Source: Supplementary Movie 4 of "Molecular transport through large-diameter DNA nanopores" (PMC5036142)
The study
The authors build DNA origami channels designed to act as membrane pores and test them on artificial lipid membranes. The T pore is a flat DNA plate with a hollow stem, designed with an opening about 4 nm wide. No living cells are involved.

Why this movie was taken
It belongs to the 'inside-out' dye tests. T pores and a fluorescein-dextran conjugate (dextran 500,000 MW, nominal radius 14.7 nm) were enclosed in a giant unilamellar lipid vesicle during its preparation. A small dye, Atto 633, was in the outside solution; it is imaged in Supplementary Movie 3 of the same vesicle and is not the signal here. This is a single confocal panel of the fluorescein channel, shown in yellow, which reports the enclosed dextran. Room temperature. The printed clock runs from 00:05 to 10:15 over 123 frames, about 5 units per frame; it is probably hours:minutes (5 min per frame), but the unit is not stated. Scale bar 10 µm.

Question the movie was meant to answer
How does the fluorescein-dextran signal inside and outside the vesicle behave over time when T pores are enclosed with it?

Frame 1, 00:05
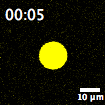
The system is a synthetic compartment: a single giant unilamellar vesicle, whose lipid bilayer encloses a watery lumen holding fluorescein-dextran and T pores. An intact bilayer is nearly impermeable to large hydrophilic polymers, so dextran should stay wherever it was enclosed. The T pore is meant to change that selectively: from the lumen, its DNA plate should dock on the inner leaflet and its hollow stem span the membrane, opening a water-filled path about 4 nm wide. A small dye could diffuse through, but a dextran of 14.7 nm nominal radius, roughly 29 nm across, should be too bulky, although flexible chains can sometimes thread through openings narrower than their coil. The dextran therefore tests whether the membrane stays sealed to large solutes; rupture or large defects would let it escape.

At the start the vesicle is loaded and intact. Dextran fills a round lumen about 14 µm across evenly up to a sharp edge, while the outside solution shows only sparse speckle, probably detector noise, with no halo of leaking polymer. The lumen signal looks saturated, so a modest early loss could go unnoticed. This channel shows neither the pores nor the membrane itself, so insertion cannot be judged here.

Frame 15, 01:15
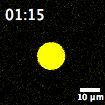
The vesicle keeps its dextran over this interval (70 min if the clock reads hours:minutes). The lumen stays evenly filled and about 14 µm across, and the surrounding solution gains no signal. A lasting hole even 100 nm in radius should drain a compartment this size within minutes, since dextran of this size diffuses at roughly 10–20 µm²/s in water. The bilayer has therefore not ruptured or held open a large defect. Slow leakage is less well tested: the lumen signal is still saturated, and escaped dextran would be diluted quickly in the much larger outside volume.

The constant size and round outline also argue against a large net flow of water, so the vesicle is probably close to osmotic balance. It moves only about 1 µm, most likely passive drift. Retention fits T pores too narrow for dextran, but a membrane without working pores would look the same here; the small-dye channel must separate these.

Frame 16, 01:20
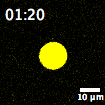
The vesicle keeps its dextran and the membrane stays sealed to it. The lumen is still evenly filled, round and about 14 µm across, and no dextran signal builds up outside. One more step adds little to the case for retention, and the saturated lumen still hides small losses.

The whole vesicle shifts about 1 µm sideways without deforming, as much as its net displacement over the previous 14 steps. A patch of membrane opening would more likely come with shrinkage or a plume of polymer, so this is probably passive motion: thermal jostling, slight flow or stage drift, which one vesicle cannot separate. If a step is 5 minutes, a free sphere this size in water should wander several micrometres per step. The smaller shift suggests that the vesicle is held back, perhaps by resting on the chamber floor, which the movie does not show.

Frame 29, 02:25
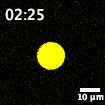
The membrane still holds its dextran after another 65 clock units: the lumen stays round and about 14 µm across, and no polymer plume or lasting rise in outside signal appears. The bilayer has therefore neither ruptured nor lost much volume.

A few isolated dimmer pixels now appear in the otherwise saturated lumen. They come and go between frames but are most evident at 02:25, so the fluorescein signal may be nearing the point where noise dips below the display ceiling. If that continues, photobleaching, slow escape of dextran or slight defocus could explain it. The scattered dots are not pores, which are far too small to resolve and unlabelled in this channel.

The vesicle shifts back and forth by about 1 µm, almost entirely along one axis. Free thermal motion should wander in both directions, so imperfect stage repositioning is now a likelier explanation than the earlier emphasis on thermal jostling, with the vesicle itself probably held nearly in place.

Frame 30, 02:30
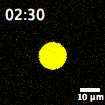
The vesicle still retains its dextran, and nothing in this step points to a change in the membrane. The lumen keeps its diameter of about 14 µm and its round outline, and no halo of polymer forms outside, so there is no sign of rupture or of a large swelling or shrinkage by water flow.

The few dimmer pixels in the lumen now lie mostly in new places relative to the vesicle. Objects stuck to the membrane would have been carried along with it, so this favours detector noise in a dextran signal close to the display ceiling, although objects drifting freely inside could also change place. There are perhaps a few more than at 02:25, but the difference is within frame-to-frame flicker and does not show dextran loss.

The vesicle shifts about 0.9 µm sideways along the same axis as before, without deforming, which again fits stage repositioning or passive drift.

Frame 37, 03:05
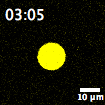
The membrane goes on holding its dextran for another 35 clock units. The lumen stays round and about 14 µm across to within roughly 0.3 µm, which rules out a volume change much above 6–7%, and no polymer accumulates visibly outside. The bilayer therefore shows no rupture and no large net water flow. If T pores are open, they are not causing a visible osmotic imbalance, but this channel still cannot show whether any have inserted.

The dimmer lumen pixels come and go without becoming steadily more numerous: they are faint at 02:35, clearer at 02:55 and sparse again at 03:00. That weakens the 02:25 suggestion that they might herald a falling dextran signal; detector noise near the display ceiling is enough, although a small loss could still be hidden by saturation.

The vesicle ends about 0.6 µm to one side after back-and-forth shifts, with perhaps 0.3 µm of slower perpendicular drift, and its shape does not change. This is probably passive motion or stage error.

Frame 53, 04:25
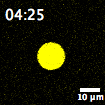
The vesicle keeps its dextran for another 80 clock units, with the bilayer still closed to the polymer on the scale this channel can detect. The lumen remains round and about 14 µm across, and its net shift is only about 0.3 µm. The outside solution gains no halo or lasting signal, so there is no sign of rupture or a large net water flow.

Dim pixels now recur in the lumen and are somewhat more numerous from 03:45 on, most clearly at 04:00, whereas the first frames had almost none. The dextran signal may therefore be sinking slowly toward the display ceiling, so the 03:05 note was perhaps too quick to settle on noise around a steady level. Photobleaching is a likely cause, because a sealed lumen cannot replace bleached fluorescein-dextran between scans. Slow escape, slight defocus or a small pH drop, which dims fluorescein, could look the same. The counts still flicker, and saturation prevents measuring any loss.

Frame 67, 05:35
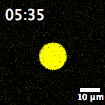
The vesicle still holds its dextran, but the fluorescein signal in its lumen is probably weakening slowly. Dim pixels recur at 04:35 and 04:50, thin out at 05:00, then become more numerous and darker by 05:25 and 05:35, beyond the counts of the first hours. This strengthens the 04:25 suggestion of a slow decline, although most of the lumen remains saturated and the loss cannot be measured.

The dim pixels are scattered through the whole lumen, but that does not reveal the cause. Dextran should mix across 14 µm within seconds, so bleaching and slow escape would both dim the interior evenly. Photobleaching remains the simpler guess; falling laser power or focus drift could also contribute. Outside, no dextran signal rises, though dilution could hide a slow leak.

The vesicle stays round and about 14 µm across to within 0.2–0.3 µm, so the bilayer shows no rupture or clear volume change. Its 0.9 µm sideways shift again looks passive.

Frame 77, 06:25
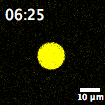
The vesicle keeps its dextran for another 50 clock units, and the bilayer shows no sign of rupture: the lumen stays round and about 14 µm across, with no polymer halo or lasting rise in outside signal. Any T pores present have therefore not opened a large path for dextran, although slow escape remains untested.

The decline suggested at 05:35 does not clearly progress. Dim lumen pixels thin out around 06:00, return by 06:10, and at 06:25 are about as common as at 05:35. They remain more frequent than in the first hours, so slow photobleaching is still plausible, but its pace cannot be read. At 06:25 many lie near the vesicle edge. That need not mean dextran is leaving there, because diffusion would even out such a gradient within seconds; the optical section probably catches less lumen near the curved edge, so noise drops below the display ceiling there first.

The vesicle shifts about 0.9 µm sideways, mostly after 06:15, without deforming, which again looks passive.

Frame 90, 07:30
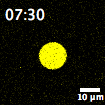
A small membrane-bound body now starts to displace dextran at the vesicle edge, while the lumen as a whole keeps its load. At 06:45 a bite about 0.7 µm deep appears on the lower flank; at 06:50 the rim is smooth; at 06:55 a notch about 1 µm deep lies roughly a quarter-turn round; and at 07:00 a dim patch cuts into the bottom. By 07:10 the outline is round again. In the companion Atto 633 movie of the same vesicle, a brightly rimmed body 2–3 µm wide straddles the membrane at each of these three places, so these are neither holes nor scan artefacts. It could be a small vesicle, a lipid clump or a lens of leftover oil. A quarter-turn per step or two suggests that it, or another like it, slides along the fluid bilayer and leaves the optical section in between.

No dextran plume follows, so the bilayer shows no rupture. The fluorescein signal resumes its slow decline: dim lumen pixels increase from about 06:35–06:40 and are commonest, scattered through the whole lumen, at 07:30. Bleaching of a well-mixed pool would do this; slow escape or focus drift could too. The diameter is about 13.5 µm, slightly below its starting value, and the sideways shift of about 0.8 µm looks passive.

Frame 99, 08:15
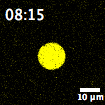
The vesicle still keeps its dextran, and a body on its membrane again displaces some of it for a moment. After a smooth rim from 07:35 to 08:00, the lumen at 08:05 has a notch about 1 µm deep on one flank just above the equator. It is gone at 08:10, and at 08:15 only a shallow dent about 0.4 µm deep remains, nearer the top.

The companion Atto 633 movie of the same vesicle shows a brightly rimmed body at the 08:05 notch, bulging outward beyond the membrane as well as into the lumen, and a bright patch of rim at the 08:15 dent. A small vesicle or an oil or lipid lens that slides along the bilayer and is only partly in the optical section at 08:15 would explain both. It may be the one seen around 07:00, but one body or several cannot be told apart, and nothing ties it to T pores.

No dextran plume accompanies the notch and the diameter holds at about 13.5–13.7 µm, which argues against rupture. Dim lumen pixels remain about as common as around 07:30, so slow bleaching stays plausible without clear further progress. The net sideways shift of about 0.6 µm again looks passive.

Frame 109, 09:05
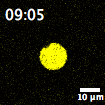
The vesicle still retains its dextran, but one or more bodies on its membrane now displace it in most frames. Notches about 1 µm deep lie on the upper flank at 08:20 and 08:25, the rim is nearly smooth from 08:30 to 08:45, and then notches 1–2 µm deep and 2–3 µm wide appear on the lower flank at 08:50, on the opposite lower side at both 08:55 and 09:00, and on the upper flank at 09:05. The body therefore stays in place for a step or two and then turns up 10 µm or so round the rim, as expected for something that diffuses on a fluid bilayer or is carried by vesicle rotation, leaving the optical section at times.

The companion Atto 633 movie of the same vesicle shows a brightly rimmed, lens-shaped body at each notch. Its outer face bulges slightly beyond the membrane and its fainter inner face into the lumen, so it straddles the bilayer. A flattened small vesicle or an oil or lipid lens would look like this. At 08:55 some dextran signal remains within the notch, probably because the body only partly fills the optical section there.

No plume follows, so these are not breaches. Dim lumen pixels are now clearly commoner, from roughly 30 per frame at the start of this interval to over 50 at its end, so the fluorescein signal keeps sinking, most simply by bleaching.

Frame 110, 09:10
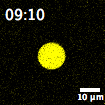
The vesicle is round again and still full of dextran: the upper-flank notch of 09:05 is gone within one step, and no other indentation shows on the rim in this section. Dextran has reoccupied the space right up to a smooth edge. A notch about 1 µm deep and a few micrometres wide takes up well under 1% of the lumen volume, so filling it requires no detectable uptake of water, and the diameter stays about 13.4 µm.

The companion Atto 633 movie shows only the plain membrane ring at this moment, without the rimmed body seen at 09:05. The body has therefore moved out of the optical section or detached, and the space is dextran again because the lumen fills whatever the body vacates. A hole is a poor explanation, because it would spill polymer outward rather than cut a bite from the lumen, and no plume appears.

Dim lumen pixels remain scattered and about as common, adding nothing clear on bleaching. The sideways shift of about 0.9 µm again looks passive.

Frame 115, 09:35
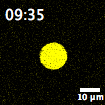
The vesicle keeps its dextran while a body travelling on its membrane indents the lumen twice more. The rim is smooth at 09:15 and 09:20. A notch a little over 1 µm deep then appears on one flank just above the equator at 09:25, lies roughly 2 µm farther up the same flank at 09:30, and is gone by 09:35. The companion Atto 633 movie shows the brightly rimmed, lens-shaped body at both positions and a plain ring at 09:35, so the notch is a small vesicle or an oil or lipid lens that slides along the fluid membrane, or is carried by vesicle rotation, before leaving the optical section. A move of about 2 µm in one step is much less than the jumps between 08:50 and 09:05, as passive wandering allows. If it is the body seen at 09:05, it had not detached for good by 09:10, but a second body is equally possible.

Dextran refills the space each time without a plume, and the diameter stays about 13.4–13.5 µm, so the notches are not holes. Dim lumen pixels are about as common as before, showing no clear further decline. The net sideways shift of about 0.9 µm again looks passive.

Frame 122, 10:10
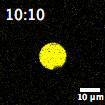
The vesicle still retains its dextran, while a body on its membrane keeps displacing some of it. At 09:40 a notch about 1–1.5 µm deep and 3 µm wide cuts into the upper flank. It is gone at 09:45, a shallow dent returns just above the equator at 09:50, and at 09:55 a dim patch lies just inside the rim there, with dextran signal still present between it and the edge. After a smooth rim at 10:00, a notch appears on the lower flank at 10:05 and a broader one, about 3 µm wide, near the bottom at 10:10.

The remaining signal at 09:55 need not mean that the body is enclosed in the lumen. The companion Atto 633 movie shows a rimmed, lens-shaped body at these places whose strong outer face lies at or slightly beyond the membrane and whose faint inner face reaches into the lumen, so it straddles the bilayer; at 09:50 and 09:55 only a bright arc shows, as if the body were partly out of the section. A flattened small vesicle or an oil or lipid lens fits, and one or several remain possible.

No plume follows, and the diameter is about 13.3–13.4 µm, so the bilayer shows no lasting breach after about 10 hours, if the clock reads hours:minutes. Dim lumen pixels are slightly more common, consistent with slow bleaching, but saturation still hides small losses.

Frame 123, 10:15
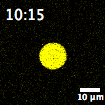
The vesicle ends the movie round and still loaded with dextran. The notch near its lowest point at 10:10 is gone one step later, and dextran again reaches an uninterrupted edge. The companion Atto 633 movie no longer shows the rimmed body there, so it has moved out of the optical section or off the membrane.

The lumen is about 13.3 µm across, slightly less than the 14 µm of the start, with almost no sideways shift and no polymer halo, so the bilayer shows no rupture or lasting large breach from 00:05 to 10:15. Dim lumen pixels are scattered and about as common as at 10:10, but clearly commoner than at the start, consistent with slow bleaching or a small, hidden loss.

Over the same period Atto 633 has entered this vesicle: in the companion movie the lumen rises from about 15% to 80% of the outside signal. The membrane therefore passes a small dye while holding back dextran, which is what T pores about 4 nm wide should do. Slow passage of the dye through the bilayer itself would also give this, and only a pore-free vesicle could exclude it.

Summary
A giant unilamellar vesicle walls off a watery lumen filled with fluorescein-dextran and T pores. The bilayer blocks large polymers. Inserted T pores should open paths about 4 nm wide, enough for a small dye but probably too narrow for dextran coils about 29 nm across.

From 00:05 to 10:15 the vesicle kept its dextran: the lumen stayed brightly filled with a sharp edge, and no plume or halo appeared outside. The bilayer therefore never ruptured or held open a large defect. Dim lumen pixels, nearly absent for the first two clock hours, rose gradually to about 60 per frame, so the fluorescein signal weakened slowly, most simply by bleaching.

Between 06:45 and 10:10 notches repeatedly disturbed the lumen edge, which became round again each time. The lumen's apparent diameter drifted from about 14.1 to 13.3–13.5 µm over the whole movie. Sideways shifts ran along one axis and looked passive.

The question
The enclosed dextran signal stays high and confined to the vesicle for the whole movie, with slow dimming, while the outside stays near background. Frames 00:05, 02:30, 06:25 and 10:15 show this; even the notched vesicle at 09:05 releases no visible polymer. For gross retention the answer is clear. For leak-tightness it is partial: the saturated lumen hides modest losses, and escaped dextran would be diluted outside. The background does rise by about half a grey level of 255 late on, as much far from the vesicle as near it, which is too little to assign to dextran.

In Supplementary Movie 3 the lumen of the same vesicle goes from about 15% to 80% of the outside Atto 633 signal over the same clock, so the membrane passes a small dye but visibly holds back dextran. That fits size-selective T pores. A wider, 9 nm DNA pore also excluded 500 kDa dextran while passing a small dye, but in that study slow multi-frame filling was set aside as bilayer leak (PMC6906287). Filling is slow here too, and none of the movies is labelled as a pore-free vesicle under the same conditions, so the route of the small dye is not proven.

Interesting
Transient notches, about 1–2 µm deep and up to 3 µm wide, appear from 06:45 (clear at 08:50 and 09:05, absent at 10:15). At the clear notches the Atto 633 movie shows a brightly rimmed, lens-shaped body straddling the membrane. I am confident that a body displaces dextran; whether it is a small vesicle or a lens of lipid or leftover oil is a guess. A membrane dye, an oil stain and fast z-stacks would tell.

The dextran disc narrows by about 5%. The membrane position fitted in the Atto 633 movie narrows by only about 3% (roughly 9% of volume if real), so part of the narrowing is probably a dimming edge. The outside Atto 633 signal rises by about a quarter, as evaporation would cause, and evaporation would also draw water out of the vesicle. Confidence is low: focus drift could narrow the section, and shrinkage alone should concentrate dextran, not dim it. A sealed chamber and unsaturated z-stacks would test this.

The lumen dims slowly. Bleaching is likely, but slow dextran threading through pores, membrane defects or a pH drop could contribute; confidence in the cause is moderate to low. Unsaturated imaging of vesicles with and without pores, at different scan intervals, plus a pH-insensitive dextran label, would separate these.

